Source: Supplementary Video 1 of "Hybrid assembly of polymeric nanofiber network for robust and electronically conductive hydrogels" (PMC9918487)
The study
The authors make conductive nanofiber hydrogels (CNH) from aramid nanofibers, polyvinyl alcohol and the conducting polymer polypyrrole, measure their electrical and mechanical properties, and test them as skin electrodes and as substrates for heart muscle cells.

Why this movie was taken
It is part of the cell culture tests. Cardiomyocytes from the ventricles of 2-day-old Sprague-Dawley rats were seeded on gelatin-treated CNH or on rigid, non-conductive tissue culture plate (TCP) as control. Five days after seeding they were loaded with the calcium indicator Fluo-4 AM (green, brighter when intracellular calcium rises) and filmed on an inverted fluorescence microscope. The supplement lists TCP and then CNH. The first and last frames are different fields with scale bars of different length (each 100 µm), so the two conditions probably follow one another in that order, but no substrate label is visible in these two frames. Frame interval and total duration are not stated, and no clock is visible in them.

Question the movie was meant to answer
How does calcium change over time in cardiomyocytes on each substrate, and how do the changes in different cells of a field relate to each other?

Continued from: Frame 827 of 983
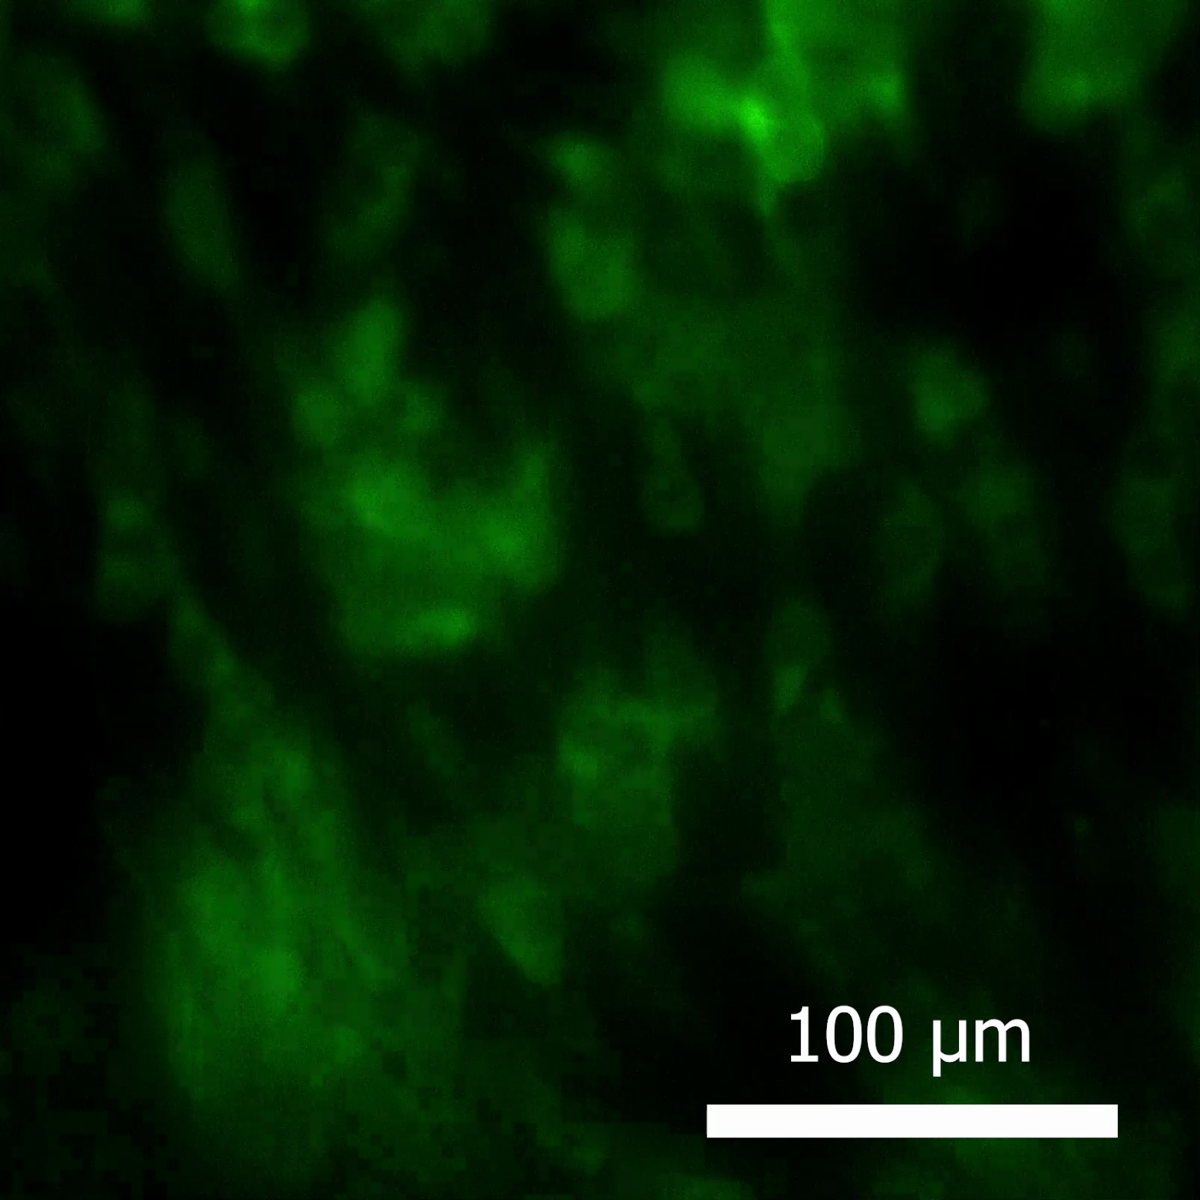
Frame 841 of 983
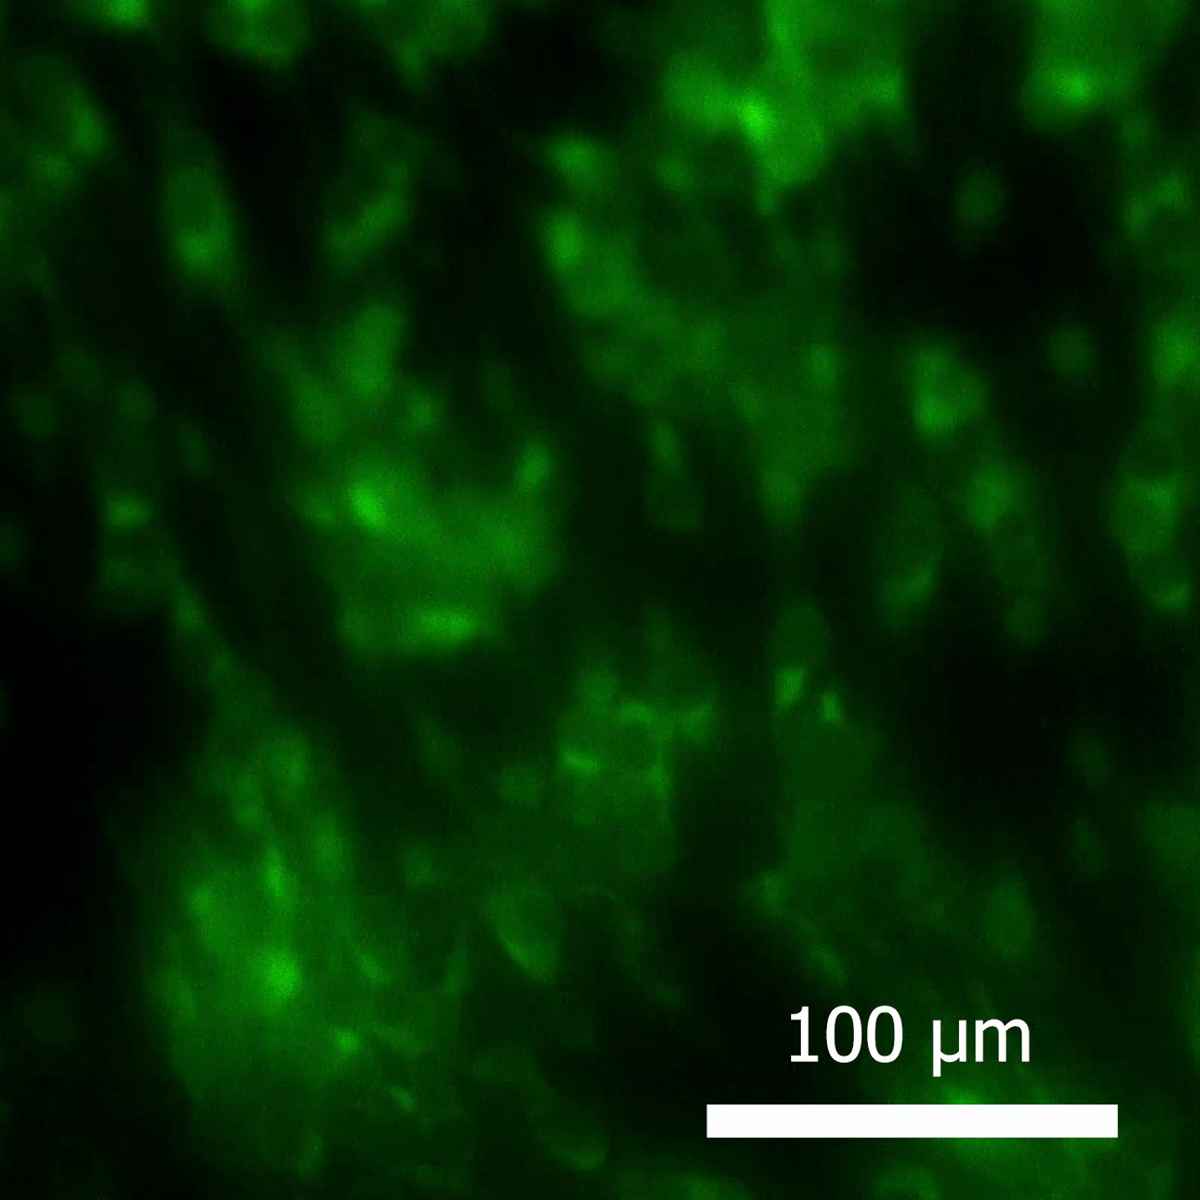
The myocytes in this second gel field fire a shared calcium transient, so the slow creep before it led up to a beat. By 829, within two frames of 827, Fluo-4 is high in the compact clump, the bundle of parallel cells and the smaller islands, with no resolvable front. Excitation therefore probably crosses the dark gaps through thin or out-of-focus contacts, though common pacing remains possible.

Calcium again falls more slowly than it rose, and in two stages: the signal slips only a little by 836, then drops steeply to 841. Such a shoulder fits an action-potential plateau that keeps calcium entering before SERCA and the sodium-calcium exchanger gain the upper hand, but dye saturation at high calcium could flatten the top in the same way. The brightest patch at the field's edge changes proportionally less, perhaps because it includes non-beating cells.

Between 829 and 832, bright spots sharpen within the clump and bundle, and several persist at 841 as calcium falls. Contraction probably shifts tissue through focus, with relaxation still incomplete.

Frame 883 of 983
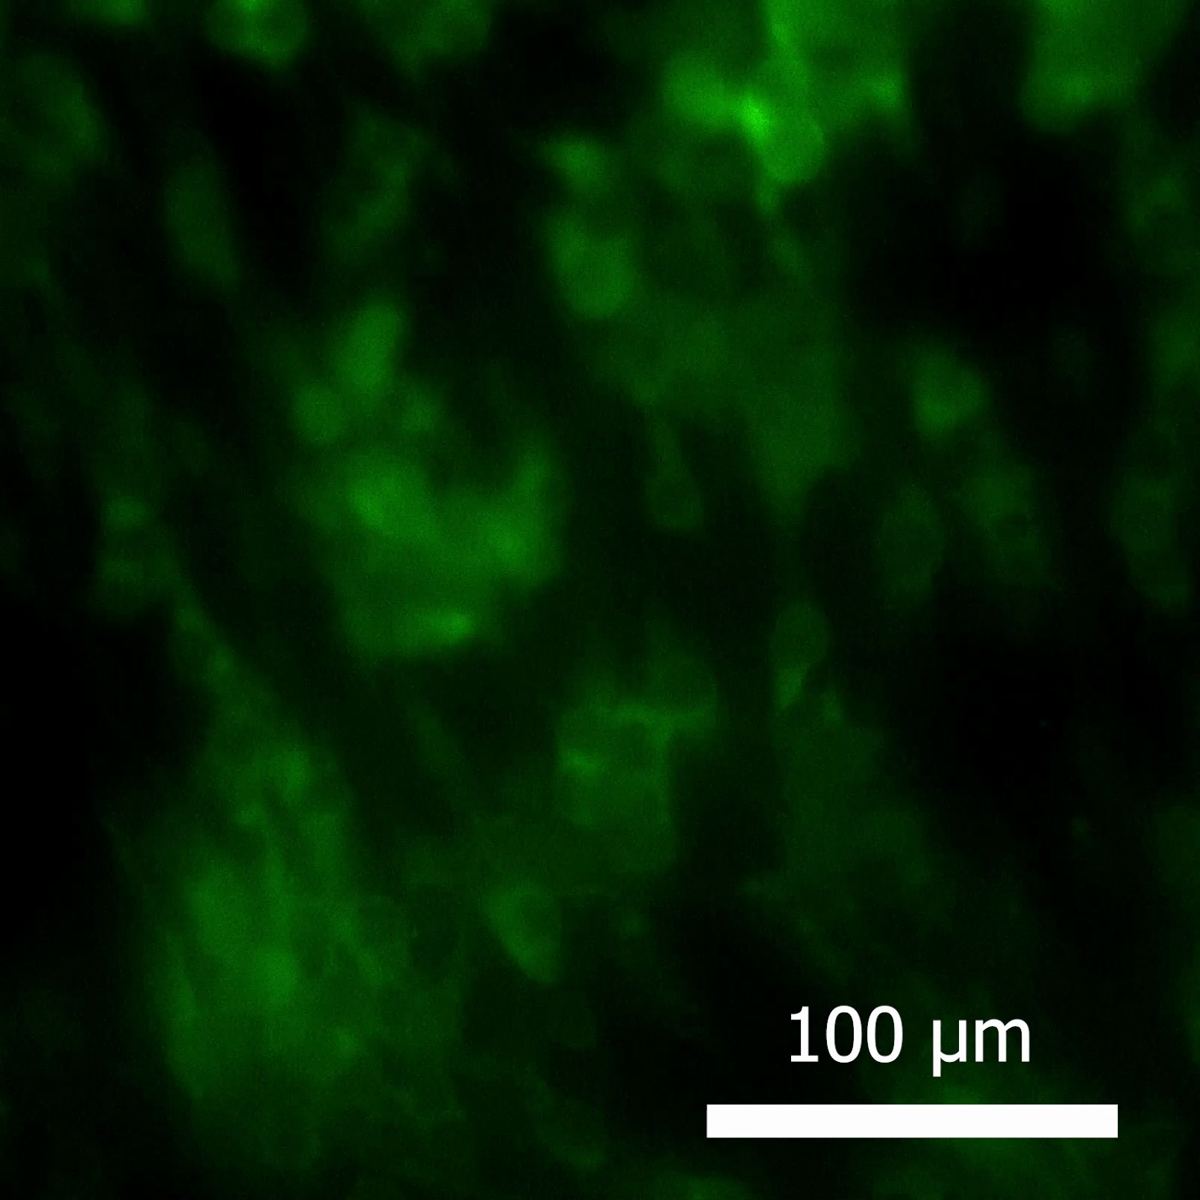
The myocytes in this second gel field finish clearing calcium, relax and seem to be working up to another beat. Fluo-4 keeps falling in the clump, the parallel bundle and the smaller islands, steeply to about frame 848 and then more slowly to a minimum near 864, as expected while SERCA and the sodium-calcium exchanger restore resting calcium. The bright spots that appeared during the beat fade into smoother cell bodies over the same period, a little later than the calcium, so the tissue has probably lengthened back to its resting position. This supports the earlier reading of them as a sign of contraction.

From 869 to 883 Fluo-4 creeps up again, by more than a quarter in the clump and over a third in the bundle, without the abrupt jump of an upstroke. The brightest edge patch rises only about 2%, much as it responds little to full beats, so changing illumination is unlikely. Slow calcium entry or reticulum leak between action potentials fits; in sinoatrial pacemaker cells, local reticulum release before the beat drives inward sodium-calcium exchange current and hastens firing (PMC3695077). Whether that operates here is a guess. If an upstroke follows soon, this field's interval is nearer 55 frames than 73.

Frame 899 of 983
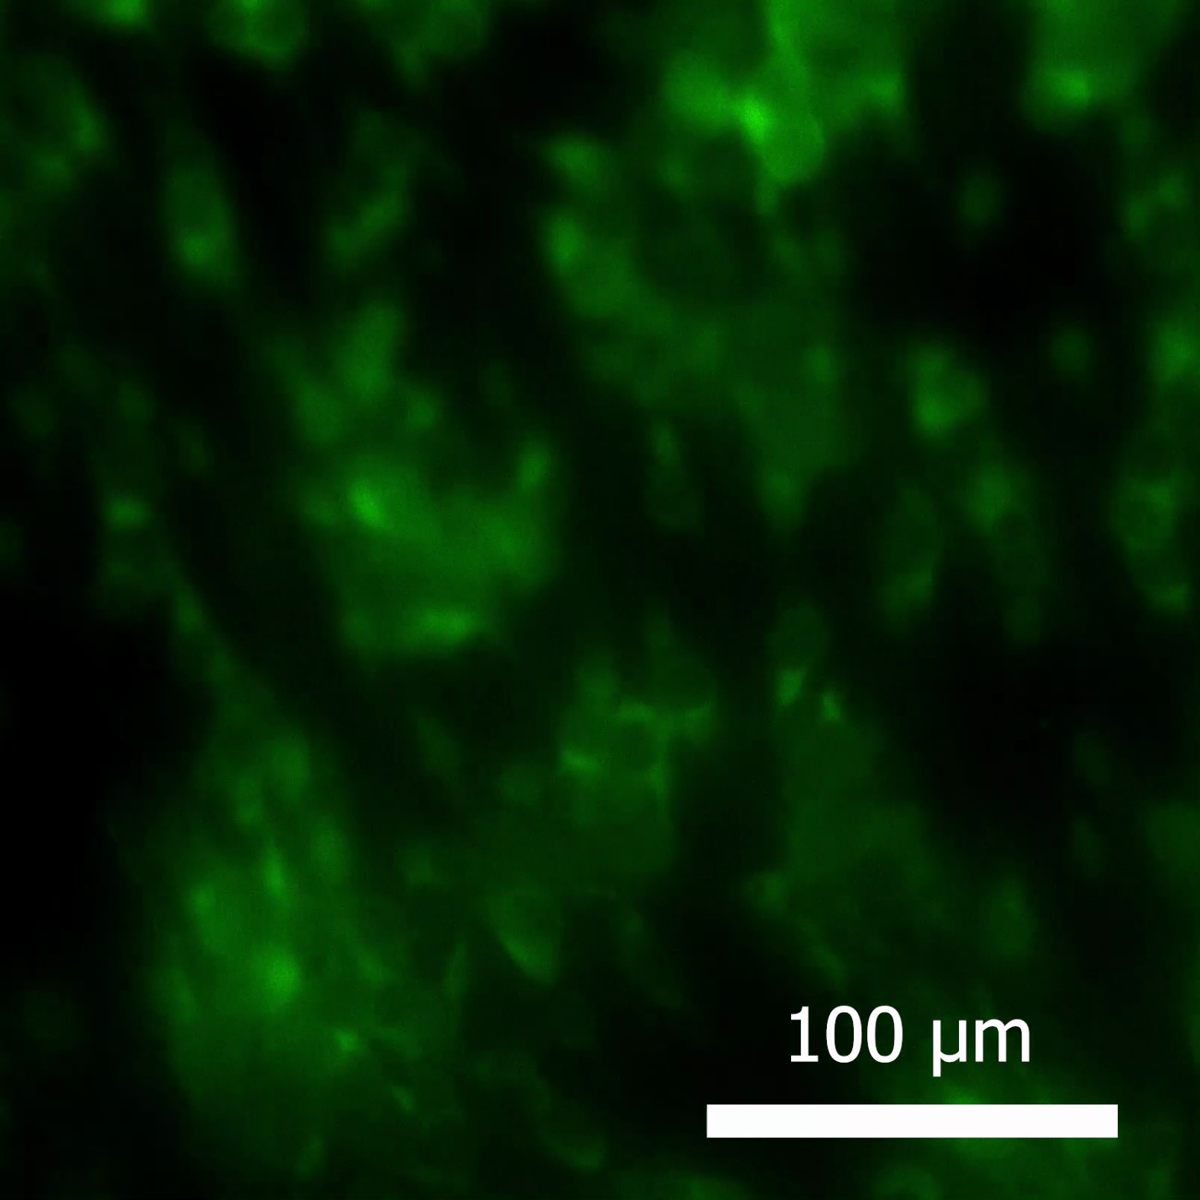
The myocytes in this second gel field fire another shared calcium transient, the second seen here, and are partway through recovery. Fluo-4 is high in the clump, the parallel bundle and the smaller islands by frame 886, with no island visibly leading, then falls strongly by 899. Upstrokes near 828 and 885 give an interval of about 57 frames, shorter than the first field's 70 to 73. If the frame rate is unchanged, the two fields beat at different rates, as expected if each culture has its own pacemaker-like cells. External pacing at different rates is not excluded.

Calcium again precedes movement: the bundle still shows ring-like outlines at 886, but bright spots sharpen within it by 888. These spots persist at 899, when the islands are almost as dim as before the beat yet look more granular, and small cells in the dark gaps appear more distinct. Contraction has probably shifted tissue through focus, with mechanical relaxation lagging calcium removal.

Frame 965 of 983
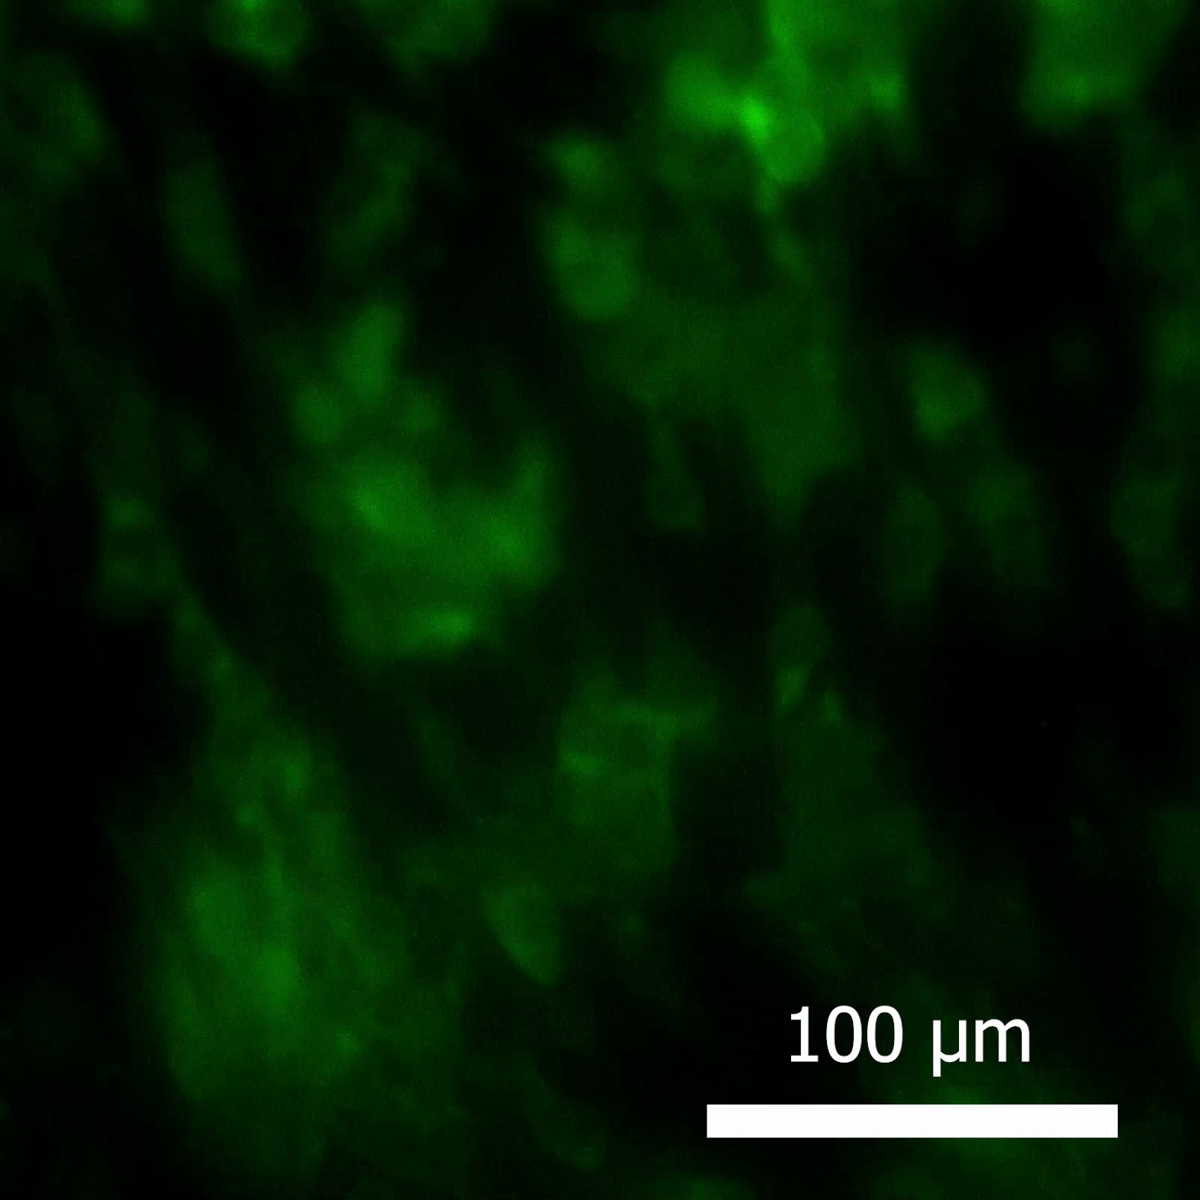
The myocytes in this second gel field finish clearing calcium and then rest longer than before. Fluo-4 drops clearly in the clump, the parallel bundle and the smaller islands and reaches its floor by about frame 911 to 915, again consistent with SERCA and the sodium-calcium exchanger restoring resting calcium. The bright spots in the bundle fade into smoother cell bodies and the small cells in the dark gaps nearly vanish, as expected if relaxing tissue returns to its earlier focal position after calcium has fallen.

A very small rise follows around 925 to 935 but sinks back by 941; it may be a creep that failed to reach threshold, though it amounts to only a few percent. The beat predicted near frame 942 does not appear, and none has clearly begun by 965, about 80 frames after the last upstroke. The 57-frame interval was therefore not a steady period: this field beats irregularly, which argues against fixed-rate pacing and fits a variable pacemaker-like source. Every island pauses together, supporting shared excitation. From about 951, Fluo-4 creeps up again toward 965, by about a tenth, while the brightest edge patch rises only about 3%. This resembles the creep before the earlier beats but shows no abrupt upstroke.

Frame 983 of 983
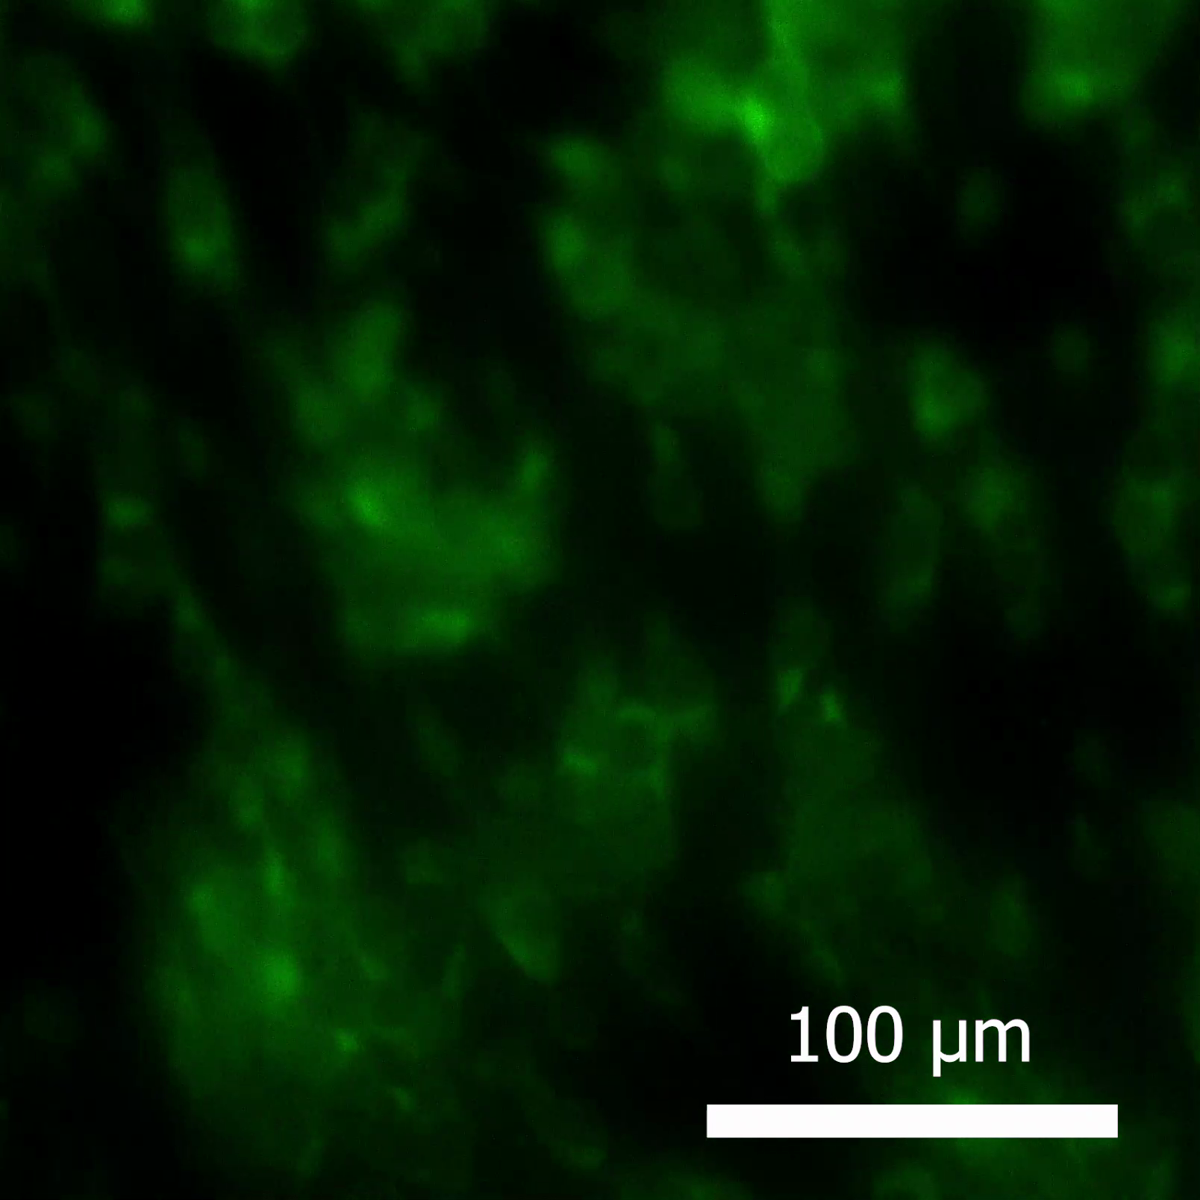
The myocytes in this second gel field fire a third shared calcium transient, so the long pause was a delayed beat. By frame 968 Fluo-4 is high in the clump, the parallel bundle and the smaller islands, with no visible leader. It falls from about 974 and is near baseline by 983, probably through SERCA and the sodium-calcium exchanger. Intervals of about 57 and 81 frames confirm an irregular rhythm. The slow creep came before all three beats, almost only in tissue that beats, and may reflect calcium leak or entry while a pacemaker-like cell approaches threshold.

At the peak, thin processes and ring-like cells light up in the dark areas beside the bundle, supporting contacts that could carry current. The bundle is still more granular at 983 than at 965, so mechanical relaxation again seems to lag calcium removal.

Both gel fields thus flash as units, whereas cells in the two plate fields flickered with weak transients on separate schedules. The contrast fits stronger electrical coupling on the gel, but the movie alone cannot show that conductivity, rather than stiffness, cell density or culture variation, causes it.

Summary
In neonatal ventricular myocytes, an action potential normally admits calcium through L-type channels and triggers sarcoplasmic reticulum release through ryanodine receptors. Troponin binding then drives contraction, and SERCA and the sodium-calcium exchanger restore rest. Gap junctions let neighbours share excitation.

After the caption "Cells on TCPs", two plate fields (17 to 241, 243 to 471) never flashed as a whole. Single cells or small patches cycled calcium on their own, with swings of roughly 10 to 30% and intervals from about 10 to 60 frames, while the layer slowly faded. After "Cells on CNHs", myocytes in the first gel field were caught in a shared decay (495 to 557). They then fired as a unit near frames 559, 632, 706 and 775, each rise taking a few frames and the steep fall about 25, with one side leading every time by 1 to 2 frames. A second gel field, probably on CNH, fired near 828, 885 and 966, all islands together but at uneven intervals, after a slow creep in resting signal. Blurring or sharpening of cell outlines after calcium rose suggests contraction.

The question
On the plate, calcium rises and falls locally and out of step: even two touching cells were uncorrelated (17 to 241), and signals were unrelated beyond about 20 µm in the first field. In the second, patches 20 to 30 µm wide kept separate schedules, though blur widens them. On the gel, cells across each field rise and fall together. In the first gel field the rise crosses nearly 400 µm in 1 to 2 frames, always from the side with a broad, flat cluster (559, 633, 705, 775), and repeats every 69 to 74 frames. In the second no leader is visible, and intervals vary from about 57 to 81.

So the gel fields behave as coupled tissue and the plate fields as many weakly coupled oscillators. Real rates are unknown without a frame interval, and repeated images in the second plate field suggest the fields may not share one time scale. Conductivity cannot be separated from stiffness, density or culture variation. In the companion contraction movie, a plate field moves rhythmically as a whole, which could be passive shift but warns against generalising from two fields.

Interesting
First, touching plate cells keep different periods (99 to 241). Few working gap junctions, or too little current to reach a neighbour's threshold, could explain it. The asynchrony is certain, its cause is not. Connexin-43 staining, dye transfer and voltage imaging, on gels matched for stiffness with and without polypyrrole, would help.

Second, the second gel field beats irregularly, yet its islands pause together (899 to 968), and Fluo-4 creeps up before all three beats while the brightest edge patch barely rises. One unstable pacemaker-like source with reticulum leak or calcium entry could drive this. The creep is fairly certain, its mechanism is not; voltage imaging with ryanodine or If block would test it.

Third, altered cell texture outlasts the calcium signal (805, 899, 983). Mechanical relaxation may lag calcium removal, perhaps through slow cross-bridges or gel recoil. Confidence is moderate, because focus matters. Motion tracking with traction imaging, with and without blebbistatin, would help. Some rounded cells in the first gel field change by less than a tenth during beats and may be fibroblasts or overloaded myocytes; vimentin, troponin and viability staining would identify them.

